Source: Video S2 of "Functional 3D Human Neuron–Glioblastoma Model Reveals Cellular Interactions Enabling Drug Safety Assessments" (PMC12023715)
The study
The authors build a 3D human model in collagen I hydrogel, in which a spheroid of glioblastoma cells (LN229/GFP line) is placed in a network of cortical neurons derived from induced pluripotent stem cells. They compare cocultures with cultures of each cell type alone, and test the drug temozolomide.

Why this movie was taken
It is an example from the live calcium imaging of glioblastoma cells in the 3D gel, with no stimulation described. Cells were loaded with the calcium indicator Rhod-4 AM (red; intensity changes report calcium changes). Only the red channel is shown, in one panel. The caption does not say whether this is a glioblastoma-only gel or the glioblastoma part of a coculture, and no drug is mentioned. Imaging was done on a widefield fluorescence microscope at days 21–28 of culture. Recordings were about 2 min long; the frame interval and playback speed are not given, and no clock is printed. Scale bar 50 µm.

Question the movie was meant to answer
Does calcium change spontaneously in glioblastoma cells in the 3D gel, and if so, in which cells, when and in what spatial pattern?

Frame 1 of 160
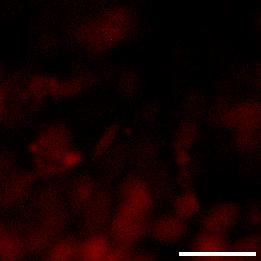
Glioblastoma cells of the LN229 line sit here at several depths in a collagen I gel, loaded with Rhod-4, which fluoresces more strongly when it binds cytosolic calcium. A resting cell keeps that calcium near 100 nM by pumping it into the endoplasmic reticulum and out across the plasma membrane. Release through IP3 receptors, or entry through membrane channels, can raise it within seconds before the pumps restore it. In other glioblastoma models, a few rhythmically active cells drive neighbours through gap junctions on long tumour microtubes, and released ATP can also spread signals. The recording asks whether such changes arise here without stimulation, and whether they stay within single cells or spread.

Most cells start with low to moderate Rhod-4 signal, probably near resting calcium. Rounded and elongated bodies crowd together in one part of the gel, while other regions are nearly empty. A beaded, strand-like structure leads to one rounded cell and may be a process, though a chain of small cells would look similar. A compact bright spot at the edge of a dimmer cell or cluster could be raised calcium, but also concentrated dye or a dying fragment. Because Rhod-4 is not ratiometric and widefield imaging adds out-of-focus light, only changes over time can identify active cells.

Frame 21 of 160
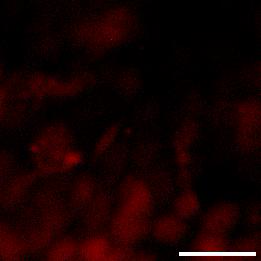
Most glioblastoma cells hold their calcium nearly steady over this interval, with no clear rise in any cell and no wave passing between neighbours. The crowded rounded cells, the spindle-shaped cell and the beaded strand keep about the same Rhod-4 signal, rising by several per cent at most, so leak and influx are probably balanced by pumping in most of them. If the 160 frames span the whole recording of about 2 min, this stretch is roughly 15 s, short enough to fall between slow oscillations, so it does not show that the cells are silent.

One dim, blurred body on the inner flank of a cell at the sparse side of the gel does change: it loses about half its signal by frame 16 and then levels off, while the cell beside it stays constant. A fall this local is not bleaching. It could be the tail of a calcium transient that began before the recording, although a deep cell or fragment leaving focus would look the same. The compact bright spot brightens only slightly, which makes a brief calcium spike there unlikely and favours trapped dye or a damaged cell.

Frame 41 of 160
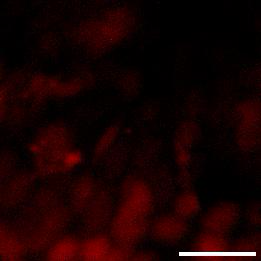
One crowded cell, at the lower edge of the cell mass, now raises its Rhod-4 signal slowly: it stays near its starting level until about frame 28 and is some 40% brighter by frame 41. Its close neighbour rises far less, so this is local rather than a field-wide change. If the file spans 2 min, the climb has already taken about 10 s, too slow for a spike. It fits a gradual calcium rise from slow entry or weak store release, though a deep cell drifting into focus would look similar.

No fast transient or cell-to-cell wave appears elsewhere. The spindle-shaped cell, the strand and the other crowded cells only creep upward by up to about 15%, and the compact bright spot creeps with them. Because a spot that probably holds trapped dye also gains signal, this creep is better explained by dye or illumination than by calcium. The body that faded at the sparse side stays at its new low level, as expected if it had finished recovering or had left focus.

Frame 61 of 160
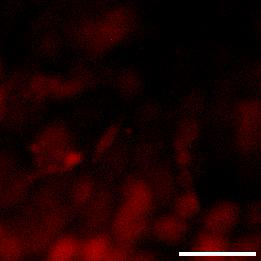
The crowded cell that began to brighten before frame 41 keeps rising, and its close neighbour now follows, so two adjacent cells at the edge of the mass hold a raised Rhod-4 signal by frame 61. The first gains another quarter and is flattening; the second gains about a sixth. Adjacent cells rising in turn could reflect slow coupling, but shared drift in focus or dye could do the same, and neither shows the fast rise and decay of a transient.

The other cells show no discrete event. The spindle, the large crowded cell and the strand continue to creep up by 10–20% while the empty gel stays dark, and the compact bright spot creeps by less than a tenth. The creep is uneven between cells, so a small calcium drift cannot be excluded, although slow dye conversion or focus change is at least as likely. The faint strip beneath the dimmer body is still present and runs toward its neighbour, perhaps as a thin cell process; shape alone cannot show that it is a tumour microtube or that it couples the cells.

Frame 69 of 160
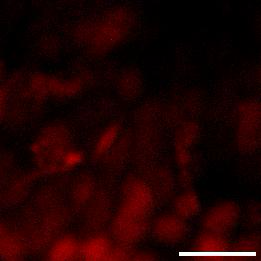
A small punctate body just beyond the tip of the spindle-shaped cell disappears, and calcium then rises in the cells around it. The body, only about 4–5 µm across as blurred, keeps a steady contrast until frame 66, weakens at 67 and is gone by 68, without any shift of the field. At 68 the end of the spindle nearest to it brightens first; at 69 the whole spindle jumps, and fainter Rhod-4 signal rises on the other sides of the vanished body, toward the beaded strand and around the spindle's flank.

This order and place suggest that the body, perhaps a dye-filled fragment, bleb or dying cell, burst and released a diffusible signal. In cultured astrocytes, lysing one cell evokes calcium release in its neighbours, blocked in most of them by degrading ATP (PMC9364045). The movie reports neither rupture nor ATP, and the body might instead have moved out of focus by coincidence. If the file spans about 2 min, the spindle's jump takes about a second, fitting release from the endoplasmic reticulum, entry, or both. The crowded rounded cells and the compact bright spot do not yet join in.

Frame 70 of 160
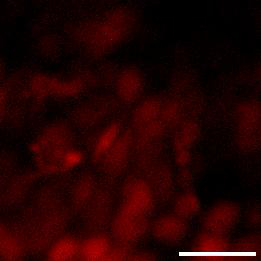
A ring of neighbouring cells now raises calcium together around the place where the small body vanished, so the event is multicellular and has a clear centre. The spindle gains more Rhod-4 signal, while the dim cell against its flank, the rounded cell above it, two or more cells toward the beaded strand and a dim body on the spindle's other side all brighten. The diffuse rise at frame 69 was therefore probably these cells starting to respond, rather than scattered light.

The responding area is now some 50–70 µm across and stays centred within about 6 µm of the lost body. A point source releasing a diffusible signal explains this better than one cell driving the next, and the rounded cell answers despite its gap from the spindle. If the file covers about 2 min, the edge moves 10–18 µm per frame, or about 13–24 µm/s. In astrocytes, gap-junction spread runs near 23 µm/s and ATP-carried spread near 9 µm/s (PMC5640625), so speed alone does not decide. If this is a coculture, some responders could be neurons. The crowded rounded cells show little change yet.

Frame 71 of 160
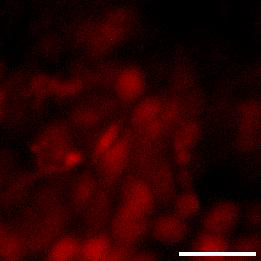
The calcium rise deepens across the whole central group, including the spindle, which supports a true multicellular transient. The rounded cell and the flank cell gain the most Rhod-4 signal in this step, the pair toward the strand continues upward, and the body on the spindle's other side becomes distinct. The spindle also keeps climbing, so no cell has yet reached a plateau.

The cells within about 20 µm of the vanished body passed half of their rise by frame 70, and those 20–35 µm away do so now. That ordering by distance fits a signal spreading from the centre. Each cell's climb lasts several frames, which fits IP3-driven store release, though sustained entry or slow dye response would look similar. In a human astrocytoma line, ATP raises calcium mainly through P2Y receptors and phospholipase C (PMC2955562), so glioma cells can answer released ATP in this way; whether LN229 cells do so here is not tested. The nearest crowded cells begin to lift slightly, the small rounded one by about a sixth, so recruitment is starting to leave the central group.

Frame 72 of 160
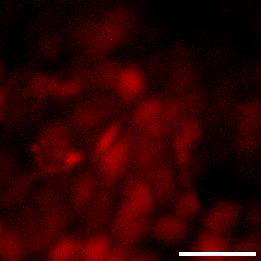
The central cells slow as they near their peak, while calcium starts to rise in a wider circle. The rounded cell and the flank cell still gain clearly, the spindle continues upward more slowly, and the pair toward the beaded strand has nearly stopped climbing. Such staggering would fit each cell setting its own release and pumping after a common trigger, though cells at different depths also blur differently.

Farther from the centre, the strand's upper lobe and the segment below it brighten, as do deeper cells between the flank cell and the strand. The large crowded cell and the smaller rounded one near the compact spot also rise for a second frame, so recruitment is outward in several directions, not only toward the strand. The compact spot gains signal too, but no more than the gel and cells around it, so it probably lies over responding cells rather than responding itself. The outer gel stays dark, which argues against a field-wide brightness change. No cell has clearly begun to recover, as expected if release or entry still matches or exceeds pumping.

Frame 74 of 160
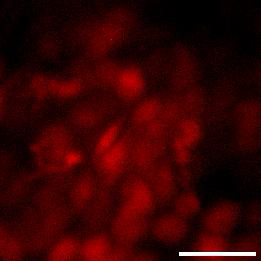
The calcium rise now clearly involves the beaded strand and, at the same time, the nearer crowded cells, so the event is spreading outward on several sides. The strand's upper lobe gains Rhod-4 signal at each step from frame 72 to 74, and the segment just below follows. The faint beads farther down rise only a little, and the attached cell no more than the haze around it. The lobe has the size and outline of a small cell body, which favours a chain of cells over a single process. The large crowded cell, its smaller rounded neighbour, the deeper cells and the elongated cells beyond the compact spot also brighten.

The lobe lies about 40 µm from the vanished body and passes half of its rise three frames after the innermost cells. The edge of the response now advances about 5 µm per frame, roughly 7 µm/s if the file spans 2 min, slower than at the start. A slowing front is expected when a released substance such as ATP diffuses and dilutes, though gap-junction spread also weakens with distance. The spindle, flank cell, rounded cell and pair are still rising slightly toward their peaks.

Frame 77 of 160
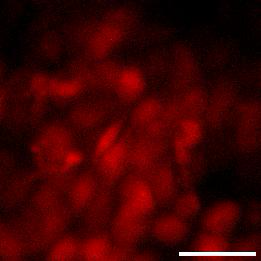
The calcium rise keeps moving outward while the first responders sit at their peak. The strand's upper lobe gains more Rhod-4 signal, a dim body just beyond it becomes distinct, and weaker signal lifts in the sparser gel beside it. On the other sides, the large crowded cell, the rounded cells farther out and the blurred upper cell now brighten well beyond flicker, so the crowded region has been recruited too.

Timing follows distance from the vanished body: cells 40–50 µm away passed half of their rise at about frame 73, and cells 65–70 µm away do so at about 76–78. If the file spans 2 min, that is roughly 10 µm/s over the outer part, close to the ATP-carried spread measured in astrocytes (PMC5640625). A graded response to one central trigger fits as well, and out-of-focus light softens the order. The spindle, flank cell, rounded cell and pair change by only a few per cent, so release or entry still balances pumping there. The faint lower beads and the attached cell remain the weak exceptions.

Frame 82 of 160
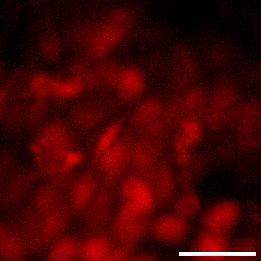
The calcium event now reaches the outer crowded cells strongly while the first group just begins to recover. The large crowded cell gains Rhod-4 signal steadily from frame 77 to 82, most clearly in its upper part, and two rounded cells farther out rise even more steeply. A blurred body in the sparse gel beyond the strand also becomes distinct. The upper part of the large cell, which lies about as far from the vanished body as the strand's lobe, passed its half-rise only about two frames later, so distance from the centre explains most of the order.

The spread is still uneven. The cell attached to the strand brightens no more than the haze around it, although neighbours on both sides rise strongly. Missing receptors, weak coupling or a different depth could explain that. The compact spot likewise keeps the same contrast over its surroundings, while the dim body it touches brightens. The flank cell, pair and rounded cell have slipped 5–10% from their peaks, as expected if pumping now begins to exceed release. Contrast over local surroundings, rather than raw brightness, therefore separates responders from bystanders.

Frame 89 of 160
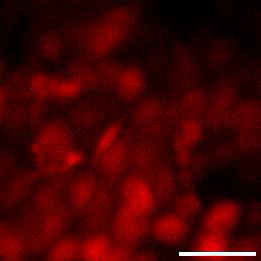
The calcium event is now recovering at its centre while its outer edge is still rising. The flank cell, the rounded cell and the pair toward the strand lose Rhod-4 signal gradually from frame 82 to 89, and the strand's upper lobe, still climbing at frame 77, now dims too. The outer rounded cells brighten a little further and level off. A crowded cell at the edge of the mass, one of the two that were already raised before the event, gains about a tenth, and the neighbour at the end of the faint strip also climbs. Bleaching or a focus change across the field would not give opposite trends.

Recovery is slower than onset: cells that rose within a few frames remain far above baseline after seven frames of decline, roughly 5 s if the file spans 2 min. SERCA and plasma-membrane pumps probably now exceed dwindling release or entry, though residual influx could slow the fall. The spindle, among the first to rise, has lost proportionally less than the flank cell, so recovery does not simply follow recruitment order; pump capacity or continued influx may differ between cells.

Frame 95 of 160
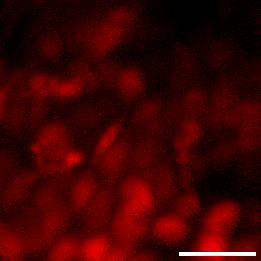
The central part of the event keeps winding down, but calcium is still rising at its far edge. The rounded cell, the pair and the strand's upper lobe lose more Rhod-4 signal in small steps from frame 89 to 95, and the spindle now declines with them. Its earlier hold therefore looks like a slower recovery rather than a lasting calcium rise. The gradual fall suggests that SERCA and plasma-membrane pumps are clearing calcium against some remaining release or influx, although slow dye unbinding could also lengthen it.

One crowded cell at the outer edge of the mass, about 80 µm from the vanished body, continues its late climb, and the blurred body at the far edge of the sparse gel stays raised. The large crowded cell has turned: its upper part falls slightly while its lower part holds, which makes the lower part look relatively brighter. A second, overlapping cell that peaked later would explain that, as would uneven calcium within one cell. If the file spans 2 min, about 20 s have passed since onset, long for a single neuronal spike but common for store-driven transients in glial cells.

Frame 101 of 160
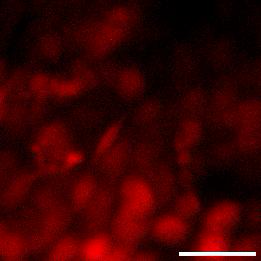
The first responding cells keep lowering their calcium, while the late outer cells differ among themselves. From frame 95 to 101 the spindle, the flank cell, the rounded cell and the pair toward the strand all lose more Rhod-4 signal, without any second rise. Pumping into the endoplasmic reticulum and out of the cell therefore probably still outpaces release and influx.

In the crowded region, one outer rounded cell has begun to fall clearly, another falls only slightly, and the crowded cell at the far edge of the mass is still climbing. The large crowded cell's upper part sinks slowly, having lost about a fifth of its rise some 18 frames after its peak; the central cells lost more than that within 10–14 frames of theirs. Prolonged store release, sustained store-operated entry or weaker pumping could explain the slower recovery, although a bright baseline and overlapping out-of-focus cells would also soften a decline. A central source would explain why the farthest cells start and peak late, but not by itself why nearby crowded cells recover at different speeds.

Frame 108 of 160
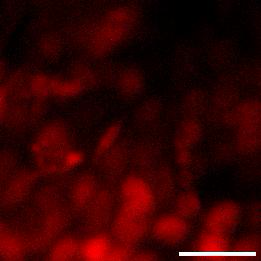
The early responders are well into recovery, and calcium has now stopped rising even in the last recruits. From frame 101 to 108 the rounded cell, the flank cell and the pair lose more Rhod-4 signal and have given back roughly 70–75% of their rise, the flank cell almost merging with the background. The strand's upper lobe falls too, so it no longer stands out much from the segment below. The spindle has given back about 60%, so it is probably still clearing calcium more slowly.

The crowded cell at the far edge of the mass reaches its peak here, about 30 frames after the central cells reached theirs. A smaller rounded cell between the compact spot and the large crowded cell dims, as does one outer rounded cell, while the upper part of the large cell sinks only slightly. The crowded cells are therefore not recovering as one unit, which fits cell-specific pumping or residual influx. Bleaching may contribute a little, though it would not explain opposite timing in neighbouring cells. About 30 s after onset, if the file spans 2 min, this remains a single event rather than a demonstrated oscillation.

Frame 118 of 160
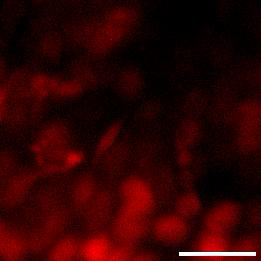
The first responding cells are finishing their recovery, and calcium is now falling in the outer cells as well. From frame 108 to 118 the rounded cell dims further, while the flank cell and the pair toward the strand fade almost into the background. The strand's upper lobe drops to the level of the segment beneath it, and the dim body beyond it nearly disappears. The spindle keeps declining slowly. This slow tail fits pumps clearing the last excess calcium, with residual influx or dye unbinding possibly prolonging it.

The upper part of the large crowded cell has now lost about 40% of its rise, one outer rounded cell more than half, and the crowded cell at the far edge of the mass has turned downward. The blurred body at the far edge of the sparse gel dims slightly.

As the haze clears, the place where the small punctate body vanished is empty and dimmer than before the event. Its loss is therefore lasting, which supports rupture or displacement over a brief flicker. No cell rises again, about 37 s after onset if the file spans 2 min.

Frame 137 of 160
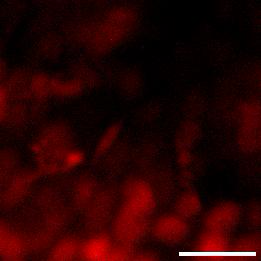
Calcium keeps falling in the crowded region, so the late recruits are recovering more slowly than the first group did. The large crowded cell loses Rhod-4 signal gradually from frame 118 to 137, mainly in its upper part on the side facing the spindle, while its lower part changes less. That upper part also rose most clearly at frame 82, so a responding cell probably overlaps a steadier one there, although uneven calcium within one cell could look similar. The smaller rounded cell beside it and the crowded cell at the far edge of the mass also dim further.

The upper part stayed above half of its rise for about 50 frames, from frame 75 to about 127, whereas the first group did so for some 27 frames. If the file spans 2 min, that is nearly 40 s against 20 s. Continued store release or store-operated entry, or slower pumping, could explain the difference.

The early responders and the spindle fade a little more. Bleaching may add to the slight general dimming, but the compact spot and the cell attached to the strand hold nearly steady. No second rise appears about 50 s after onset.

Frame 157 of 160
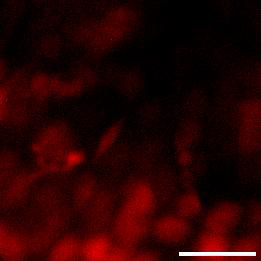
Most cells have settled to a nearly steady calcium level, and the event ends without a second wave. From frame 137 to 157 the large crowded cell and the blurred body at the far edge of the sparse gel dim slightly at most, two outer rounded cells still sink by about a tenth, and the spindle, the strand and its attached cell barely change. Pumping and leak are therefore probably close to balance again. The dimmer body beside the compact spot brightens slowly by about a tenth after frame 146, as does one crowded cell at the edge of the mass. These could be small calcium rises, but a slight late drift of the field could also produce them.

About 65 s after onset, if the file spans 2 min, the movie shows one multicellular transient: loss of a small body, a rise in the ring of cells around it, slowing outward recruitment, then cell-by-cell recovery. This favours a local release event, probably of ATP or another diffusible signal from a damaged body, over a pacemaker cell. The movie does not report the released substance, and gap-junction coupling may have helped. Responder identity also remains open if neurons are present.

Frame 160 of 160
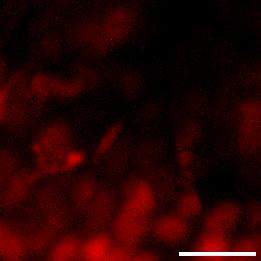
The glioblastoma cells end the recording at a steady calcium level, with no new transient in the last three frames, about 2 s if the file spans 2 min. The spindle-shaped cell, the strand and its attached cell, and the large crowded cell keep nearly the same Rhod-4 signal. Pumping and leak therefore still appear balanced, whether or not every cell has returned exactly to its earlier baseline. The compact bright spot and the dimmer body beside it vary only within flicker, and the faint strip leading to the neighbour persists, so neither suggests a late signal.

No cell group fires again in the roughly 68 s after onset. Stores may need time to refill and IP3 receptors to recover, or the trigger may simply not have recurred; the movie cannot tell these apart. A longer recording could test for rhythm, and blocking gap junctions or ATP receptors could test how the response spread.

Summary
Cells in the gel hold cytosolic calcium low by balancing release and influx against pumping. Here they break that balance together, once. Times assume that 160 frames span about 2 min.

From frame 1 to about 66 (0–49 s), no fast transient appears, but the field is not silent. One dim body at the sparse side fades by frame 16, two adjacent crowded cells brighten slowly between about frames 28 and 61, and most cells creep upward, possibly through dye or focus. At frames 67–68 (about 50 s), a small punctate body beside the spindle-shaped cell disappears and does not return. Calcium rises first in the end of the spindle facing it (68), then in the ring of cells around it (69–71). The front moves outward and slows, reaching the strand's upper lobe and nearer crowded cells by 72–75 and outer crowded cells by about 78; one cell at the edge of the mass peaks only near frame 107. First responders fall to half by about frame 98 (73 s), crowded cells later, and no second wave follows.

The simplest reading is that the body ruptured and released a diffusible signal, probably ATP, which triggered store release in neighbours. In astrocytes, lysis of one cell does this; degrading ATP blocks most responses except in adjacent cells, and farther cells peak later (PMC9364045). Neither rupture nor ATP is reported by this movie.

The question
The movie answers partly. Calcium does change with no described stimulus. The large event begins at frames 68–69, is centred within about 6 µm of the vanished body, and recruits cells by distance: half-rise comes at frame 70 within 20 µm, 73 at 40–50 µm and 76–78 near 65–70 µm. The early front moves at about 13–24 µm/s and later at about 7 µm/s. Astrocyte waves run near 23 µm/s through gap junctions and 9 µm/s by ATP (PMC5640625), so both may contribute. The dark outer gel and the unchanged local contrast of the compact spot argue against a field-wide artefact.

One event cannot establish rhythm or a pacemaker. "Spontaneous" here may mean a response to nearby damage, so controls for light and handling matter. With only Rhod-4 shown, responders cannot be confirmed as glioblastoma if neurons are present. In the companion neuron recording, the calcium rise stays mainly in one cell and its process, so a broad ring is not a general feature of this imaging.

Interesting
1. The small body vanishes one to two frames before the ring of cells responds. I am sure of its loss, its timing and its central place, and fairly confident that it is linked, but one case could be coincidence. A membrane-integrity dye, an ATP sensor, apyrase or P2Y blockers, and deliberate lysis of one cell would test this.

2. Crowded cells recover more slowly than the first group: the large one stays above half of its rise for about 52 frames against 27, and several remain brighter at frame 160 than just before the event. This could mean prolonged store-operated entry or slower pumping. The delay is convincing; the final elevation is tentative, since focus drift or dye changes could mimic it. A ratiometric indicator, with Orai or SERCA inhibitors, would help.

3. The cell attached to the strand brightens no more than the haze around it while neighbours respond. It may lack receptors or coupling, or lie at another depth. I am fairly sure of its weak response, unsure why. Confocal imaging and local ATP or IP3 uncaging would test this, and the GFP channel would identify the responders.

